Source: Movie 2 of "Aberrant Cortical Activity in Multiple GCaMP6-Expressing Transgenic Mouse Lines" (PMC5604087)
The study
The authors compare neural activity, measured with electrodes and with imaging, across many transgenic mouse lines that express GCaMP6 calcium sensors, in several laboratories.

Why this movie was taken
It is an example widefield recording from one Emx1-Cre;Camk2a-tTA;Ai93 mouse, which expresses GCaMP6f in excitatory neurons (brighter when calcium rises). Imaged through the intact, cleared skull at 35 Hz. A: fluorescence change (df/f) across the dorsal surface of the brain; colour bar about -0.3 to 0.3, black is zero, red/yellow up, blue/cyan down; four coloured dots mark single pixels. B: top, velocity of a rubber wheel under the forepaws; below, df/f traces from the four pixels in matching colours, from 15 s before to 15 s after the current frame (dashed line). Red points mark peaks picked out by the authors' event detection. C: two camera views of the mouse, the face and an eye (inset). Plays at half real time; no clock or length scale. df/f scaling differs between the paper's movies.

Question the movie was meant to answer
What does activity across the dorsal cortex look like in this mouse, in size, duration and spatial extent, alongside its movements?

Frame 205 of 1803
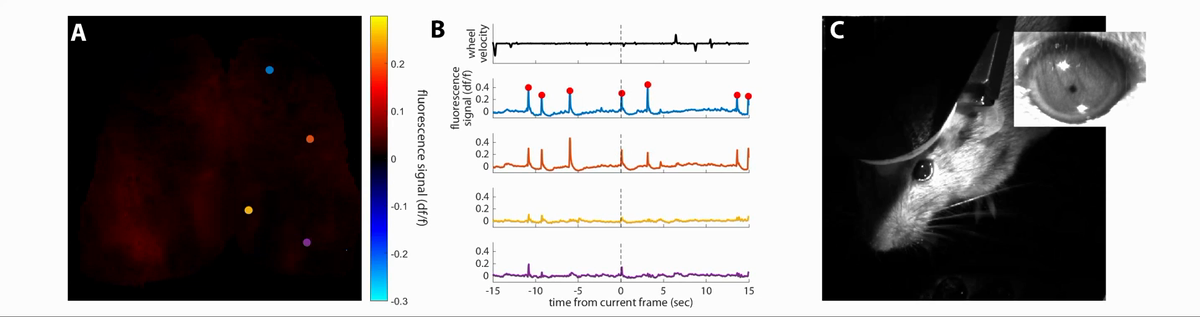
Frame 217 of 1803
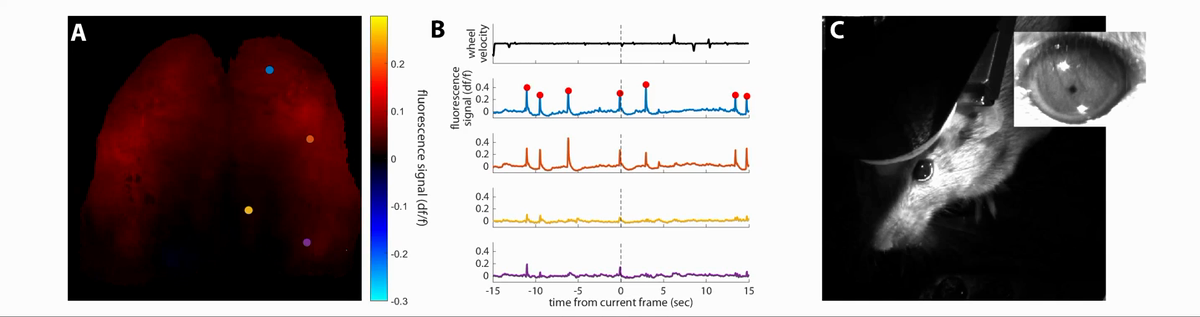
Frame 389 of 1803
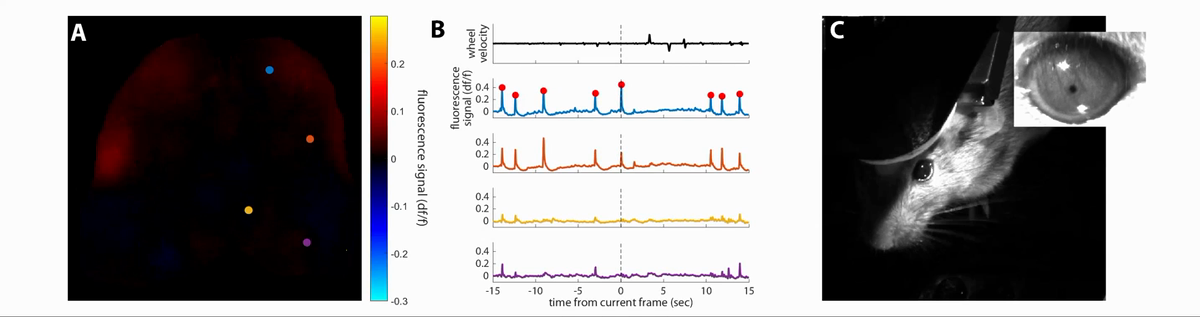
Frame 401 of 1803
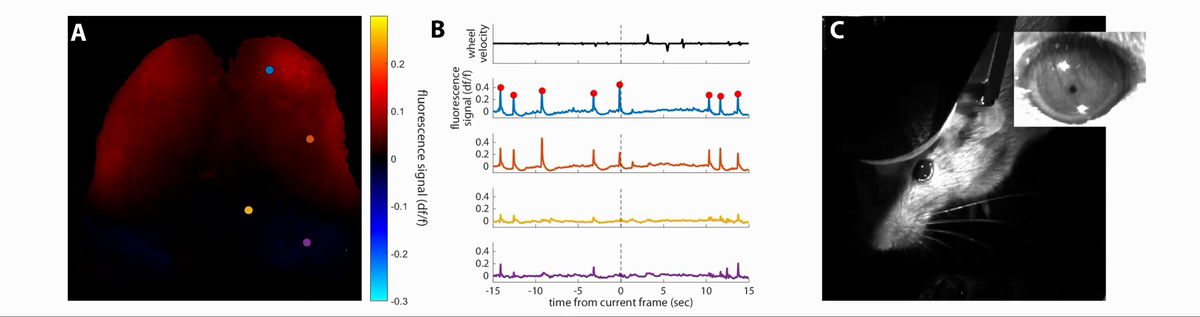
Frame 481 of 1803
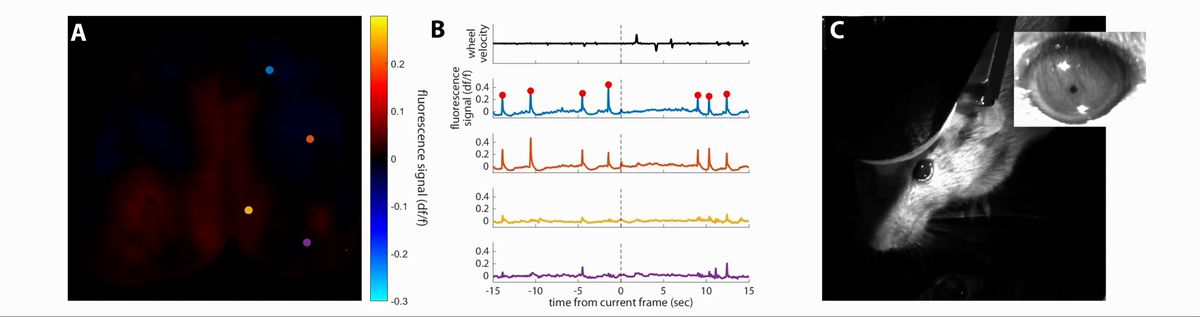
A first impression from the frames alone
One lateral cortical focus keeps reactivating, both alone and as the early hot spot of some bursts. Seen: excitatory neurons at nearly the same lateral spot brighten alone or most strongly in frames 52, 155, 669, 772, 823 and 1389. The same territory is the hottest early area of the burst at frame 389 and is very bright in the burst at 1233. The mirror site in the sampled hemisphere is less often singled out. None of the four traces covers this spot. Inference: it may be orofacial or whisker sensorimotor cortex used repeatedly during small facial movements. It could instead be a locally hyperexcitable patch that sometimes recruits the bilateral discharge. Other bursts start along both anterior margins, so it is not an obligatory origin.

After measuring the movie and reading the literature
Paired lateral spots, not one repeating focus
In this mouse a patch at the side of the cortex does light up again and again, but its mirror patch does so about as often (18 against 15 small events), and both tend to act with frontal cortex of their own side, as also seen in one other burst-prone mouse and one mouse without bursts, so it is probably ordinary paired activity rather than a special bursting spot.

The brightenings are real. In all 8 named episodes that I checked, a compact spot at the side of one hemisphere is the brightest lateral point there, at 0.03 to 0.09 df/f. 

The claim that one site is special is not supported. Outside bursts I count 18 events at the left spot and 15 at its mirror; 11 on each side are largely one-sided. Other thresholds give 15 and 15 down to 8 and 4, and the best pixels give 20 and 16. Most counts lean left, and the hottest point of a frame is left in 24 frames and right in 9. A dot and the brain edge hide part of the right side, so I cannot say whether the lean is biological.

What stands out is coupling with frontal cortex. When one lateral spot exceeds the other, frontal cortex of that side does too (r=0.82), while posterior cortex hardly follows (0.23). This holds in Movie 1 (0.63) and in the mouse of another genotype without bursts (0.56). It fits the known partnership of sensory and motor face areas, but no map was made, so that identity is inference. Several results are weaker: the two sides are themselves correlated (0.71), and event by event own-side frontal cortex rises more in 13 of 18 and 11 of 15 events, not significant on either side alone; the control mouse shows no event-level effect. Facial motion relates to both spots but not to their difference, and the other side of the face is not filmed.

The spot is not the fixed source of bursts. Of six bursts, four are stronger on the left in the first bright frame and two on the right. A left rise precedes four of six, but that count is p=0.07 against chance, only 3 of 20 such rises lead to a burst, right frontal cortex also rises before four, and the rise does not predict the leading side (p=0.79). Movie 1 shows no such rise (p=0.74). Sampling at 15 Hz cannot order onsets.

All six figures were opened. The paper gives the antero-lateral burst territory and near symmetry (Fig. 3), but I found no description of small one-sided events. Spontaneous motifs in barrel cortex are known. The finding is mostly ordinary; its cause remains untested.

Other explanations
1. Overexcitable left patch that recruits bursts (about 8%). For: rises at the left spot before 4 of 6 bursts (0.051, 0.048, 0.055, 0.032; mean p=0.009, uncorrected, found after looking). Against: as a count, 4 of 6 gives p=0.07; only 3 of 20 left rises are followed by a burst, and 3 of 13 right rises; right frontal cortex also rises before 4 of 6; the side of the rise does not predict the leading side (rho 0.14, p=0.79); no effect in Movie 1 (p=0.74).
2. Small, incomplete versions of the bursts on either side (about 15%). For: same antero-lateral territory; 69 resembles a weak bilateral burst. Against: a weaker pattern of the same layout in the mouse without bursts. Not separable from ordinary activity without electrodes.
3. Lasting left-right difference in contact, rig or field of view (about 5% as the main cause; may explain the left lean). In Movie 1 10 of 23 left events but only 2 of 20 right events are one-sided; the right lateral field there is narrower.
4. Imaging defect (about 2%). Against: brief positive events in a still outline, equal SD on both sides, same layout in 3 mice.

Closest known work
Nearest opened: PMC7026117 (in part): spontaneous motifs in limb and barrel cortex in mouse voltage imaging, described as resembling sensory responses. Same kind of event; differs in sensor, mapped sites and absence of bursts. 
PMC5604087 (source, opened): burst territory in the same movie; small lateral events not described. 
PMC5550430 (in part): interictal events from a drug focus in V1 start at the focus and at homotopic sites in higher areas; differs in imposed focus and area. 
Not opened, abstracts only: PMC5328594 (motifs in spontaneous GCaMP activity, awake and anaesthetised); PMC7835516 (bursts that look bilateral but start at shifting foci, anaesthetised rats).
Left as new: only that such paired lateral events can be seen between bursts in 2 burst-prone mice, which is expected.

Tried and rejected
Leading-side prediction: looked good as 4 of 4 against 0 of 2, but the mirror shows the same pattern of rises and the side difference does not predict the lead; rejected. Facial motion as the cause of the left-right difference: no significant link. Burst rise in Movie 1: absent. Colour decoding by nearest colour gave mixed-in white in Movies 1 and 3 and was replaced by a formula. Frame order at 35 Hz: not available. Frames 681 and 913, first listed as right-only, are not (left also up).

